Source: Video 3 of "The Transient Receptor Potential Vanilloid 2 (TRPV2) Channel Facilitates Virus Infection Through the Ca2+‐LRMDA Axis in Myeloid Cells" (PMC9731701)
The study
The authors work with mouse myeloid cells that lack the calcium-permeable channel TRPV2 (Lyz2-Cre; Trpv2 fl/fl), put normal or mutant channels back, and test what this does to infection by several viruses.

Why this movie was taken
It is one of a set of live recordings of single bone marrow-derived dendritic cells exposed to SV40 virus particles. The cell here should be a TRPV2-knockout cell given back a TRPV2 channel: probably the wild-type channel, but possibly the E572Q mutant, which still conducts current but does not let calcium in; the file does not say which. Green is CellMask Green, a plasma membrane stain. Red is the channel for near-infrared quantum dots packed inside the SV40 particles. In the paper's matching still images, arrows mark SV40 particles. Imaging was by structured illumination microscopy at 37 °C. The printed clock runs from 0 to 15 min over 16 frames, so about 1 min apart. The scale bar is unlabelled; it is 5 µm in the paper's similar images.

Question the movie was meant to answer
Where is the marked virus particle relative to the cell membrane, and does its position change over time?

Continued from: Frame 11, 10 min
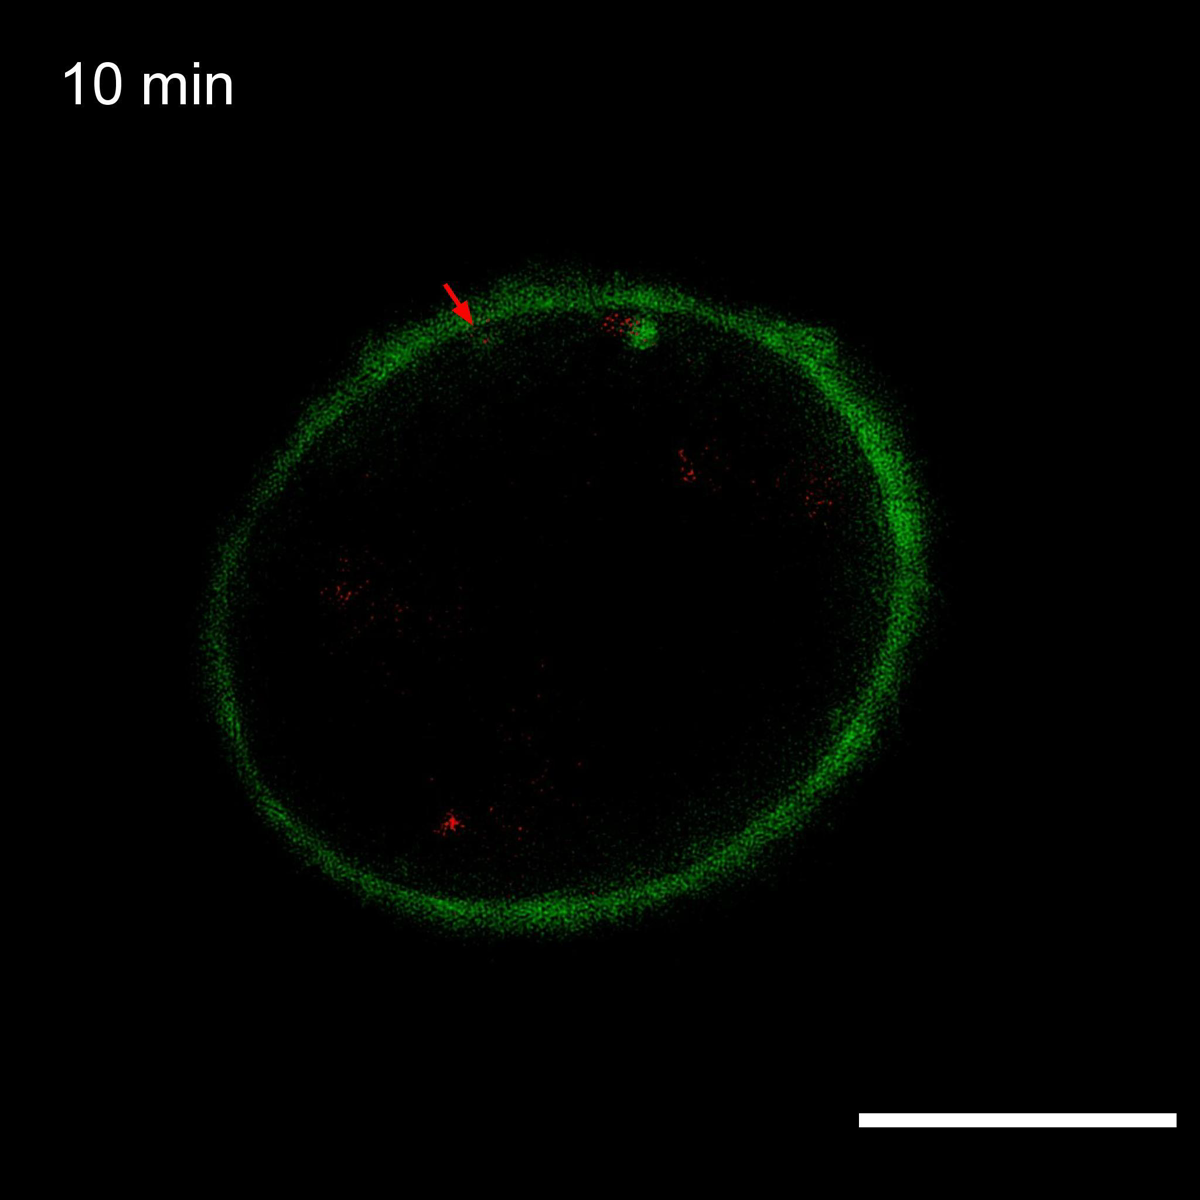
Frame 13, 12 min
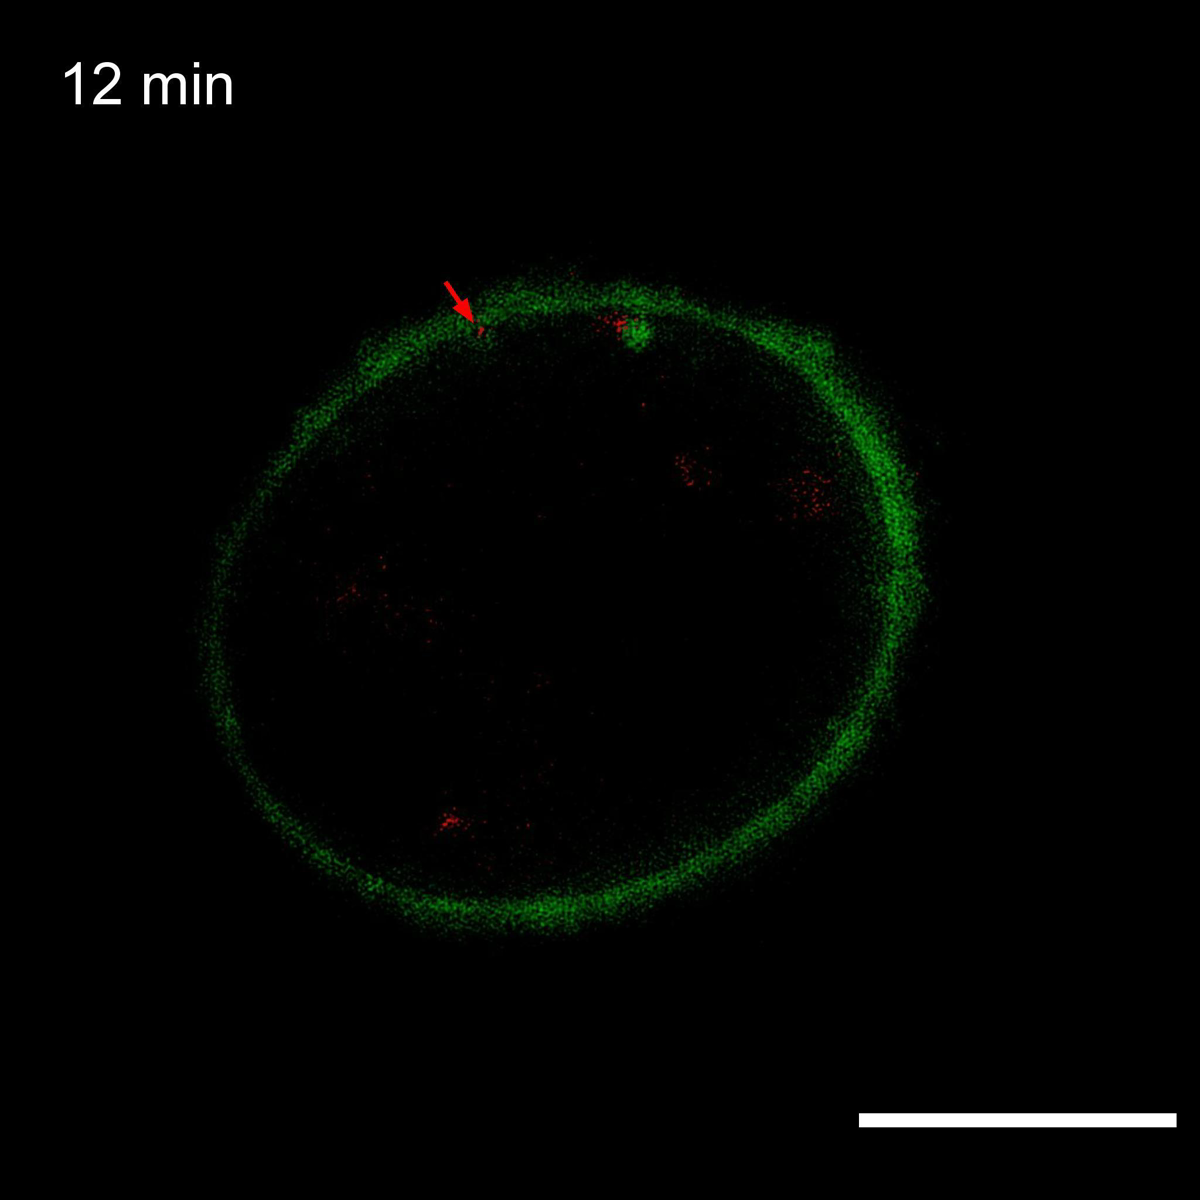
The virus has not continued inward: the main arrowed SV40 speckle returns about 0.25 µm toward the surface by 11 min, then stays at that depth within about 0.05 µm at 12 min, at the inner edge of the CellMask band. The deep step at 10 min was therefore not sustained, and was probably jitter, cortical movement or focus.

The faint CellMask patch just below the particle persists through all three time points, as it has since about 6 min. It stands out more clearly as the stain in the cytoplasm around it fades. This supports the shallow-pit reading: a tethered virion could rock within an unsealed membrane fold. A vesicle pressed against the cortex, or a sloping ruffle, could look alike.

The second quantum-dot signal stays against the membrane-facing side of the CellMask-positive body, so their association lasts but uptake remains unproven. The deeper signal near the opposite flank becomes denser and shifts about 0.1-0.15 µm along with the neighbouring membrane, suggesting cell movement and focus rather than transport. Surface ruffling is modest.

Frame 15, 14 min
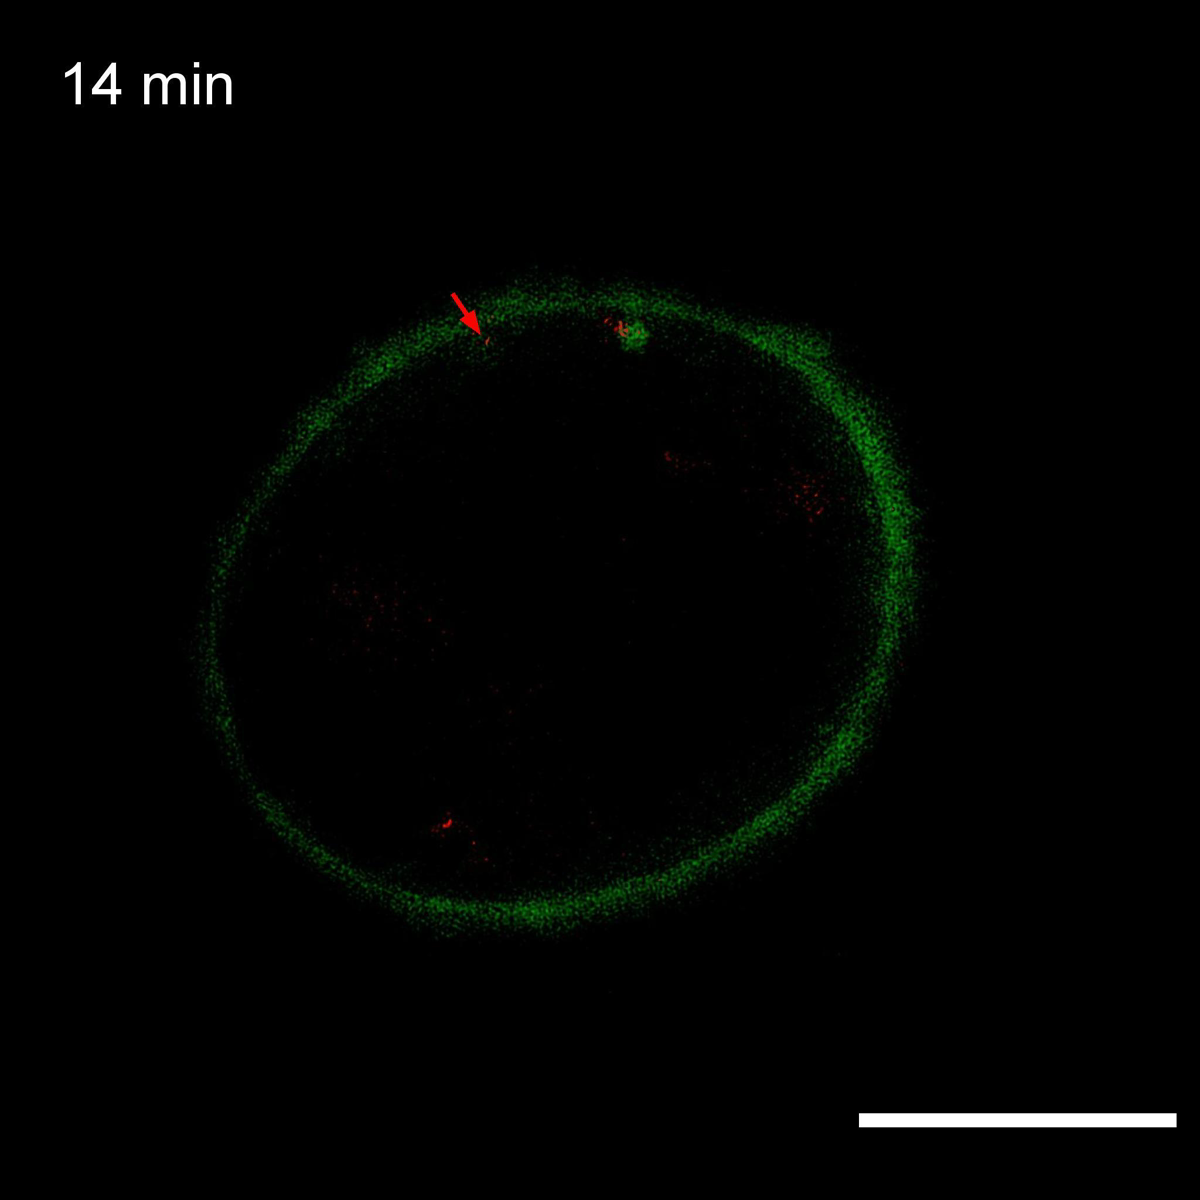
The virus edges inward again, in two successive small steps this time rather than a single jump. Between 12 and 14 min the arrowed SV40 signal shifts about 0.15-0.2 µm deeper, to just inside the dense CellMask band, while the neighbouring CellMask-positive body moves less than 0.1 µm, so whole-cell drift explains little of it. The faint CellMask patch still lies around and below the particle, as expected if virus and membrane were moving inward together in a deepening pit or a newly formed vesicle. But the step is no larger than the one that reversed after 10 min, and the signal is again weak, so rocking within an open fold or a focus change remains possible.

The second quantum-dot signal overlaps the CellMask-positive body's edge more fully, strengthening their association without proving uptake. One deeper signal disperses and shifts about 0.3 µm, probably through local movement or focus. The cortex is quiet, with only slight ruffling.

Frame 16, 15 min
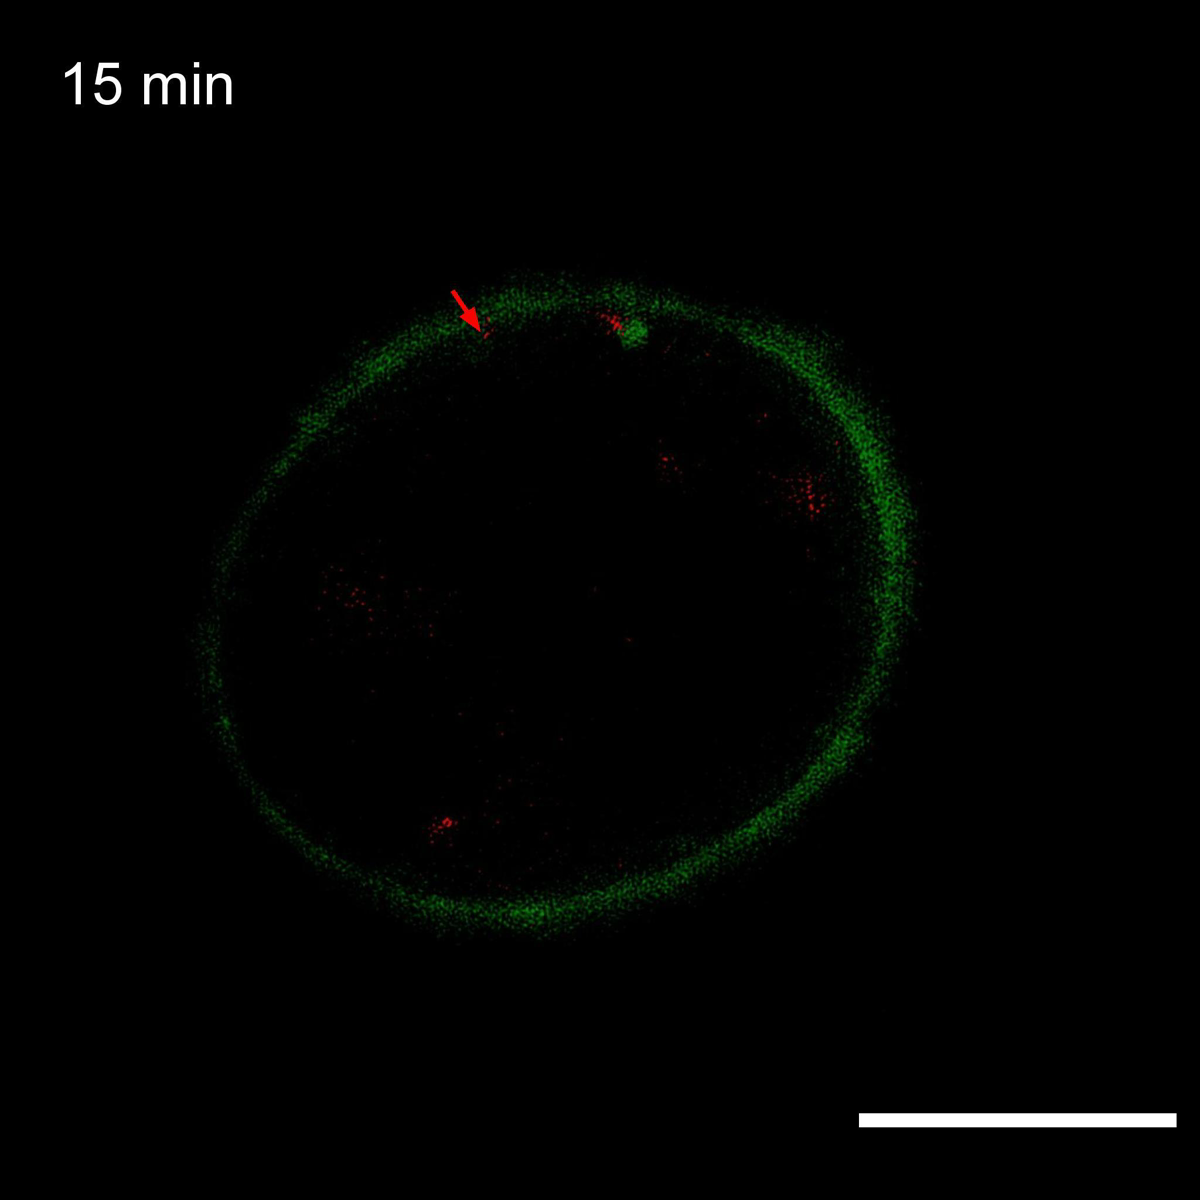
The virus ends the recording still at the cell edge, though slightly deeper than where it began. The arrowed SV40 signal moves back outward by about 0.1 µm, partly because an outer speckle reappears in the CellMask band, while its main speckle stays just inside. The particle now lies about 0.25 µm inside the middle of the band, compared with about 0.1 µm over the first 6 min. The CellMask-positive body shows no such inward shift, so this is not whole-cell drift. Small reversible steps on top of a slow inward shift best fit a virion tethered in an open membrane fold that has drawn it in slightly; faint CellMask still lies around and below it. A newly sealed vesicle trapped in the cortex remains possible. Transport into the cell interior is not seen.

The second quantum-dot signal shifts about 0.1 µm toward the membrane and now mostly abuts the body instead of overlapping it, so the fuller overlap at 14 min was not progressive uptake. The deeper signals flicker without directed transport.

If calcium entry through TRPV2 drives virus uptake, such incomplete entry could occur with E572Q, but one particle cannot identify the channel, since wild-type cells may also internalise some virions slowly or not at all.

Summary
A dendritic cell turns over its surface through actin-driven ruffling and endocytosis. In other cells SV40 exploits this by binding GM1 and bending the membrane inward; here TRPV2 calcium entry might help by softening or remodelling the cortex. Over 15 min the marked virus stayed at the cell edge but settled slightly deeper. It lay on average about 0.1 µm inside the middle of the CellMask band over 0-6 min, touching the band's middle at 1 and 3 min, and about 0.25 µm inside it over 10-15 min. The steps were irregular, with partial returns at 11 and 15 min. From about 6 min a faint CellMask patch persisted just below it. This fits a virion drawn a short way into a membrane fold, although a vesicle trapped in the cortex could look the same. The far-flank bulge sank by 4 min, small ruffles came and went, and the outline was smoother by 8 min. A second quantum-dot signal stayed on or near a CellMask-positive body under the membrane. The deeper signals showed no clear directed transport to the interior.

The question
The marked particle remained near the inner border of the membrane band. It moved about 0.6 µm along the cell edge, but the body and the whole cell outline moved about as far, so this was mostly drift. Relative to the band it moved inward by about 0.15-0.2 µm; the body did not, so drift does not explain this. The movie answers partly: position does change, toward the inside, but no travel into the interior is seen by 15 min. Two of the paper's 30 min recordings, Videos 4 and 6, show no such inward shift, whereas 15 min Video 5 shows one of about 0.25 µm. The movie cannot show whether the virion was outside, in a pit or in a sealed vesicle, because the band is far thicker than the virus and its stain more than halves. It does not identify the TRPV2 variant.

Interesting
1. The second quantum-dot signal caps the CellMask-positive body at first, parts from it at 6-9 min, and touches its membrane-facing side again from 10 min onward. Virus may dock on an endosome or lie in the neck of an infolding. The association is fairly certain; docking is a guess. Z-stacks with Rab5 and a membrane-impermeant quencher would separate open from sealed compartments.

2. A faint CellMask patch lies about 0.2-0.4 µm below the marked virus from about 6 min, and the virus comes closer to it after 10 min. It may be a fold or early endosome receiving the virion, or a ruffle in oblique view. Persistence is fairly certain, its nature a guess. Fast z-stacks with a dynamin or caveolin reporter and a pH-sensitive virus label would test this.

3. The cell loses its bulge and smooths its outline in the first 8 min, before most of the stain loss. The cortex may be settling after virus contact, or light may be suppressing ruffling; focus could contribute. Smoothing is moderately sure, its cause unknown. Virus-free and low-light controls with LifeAct and a calcium reporter would test this.

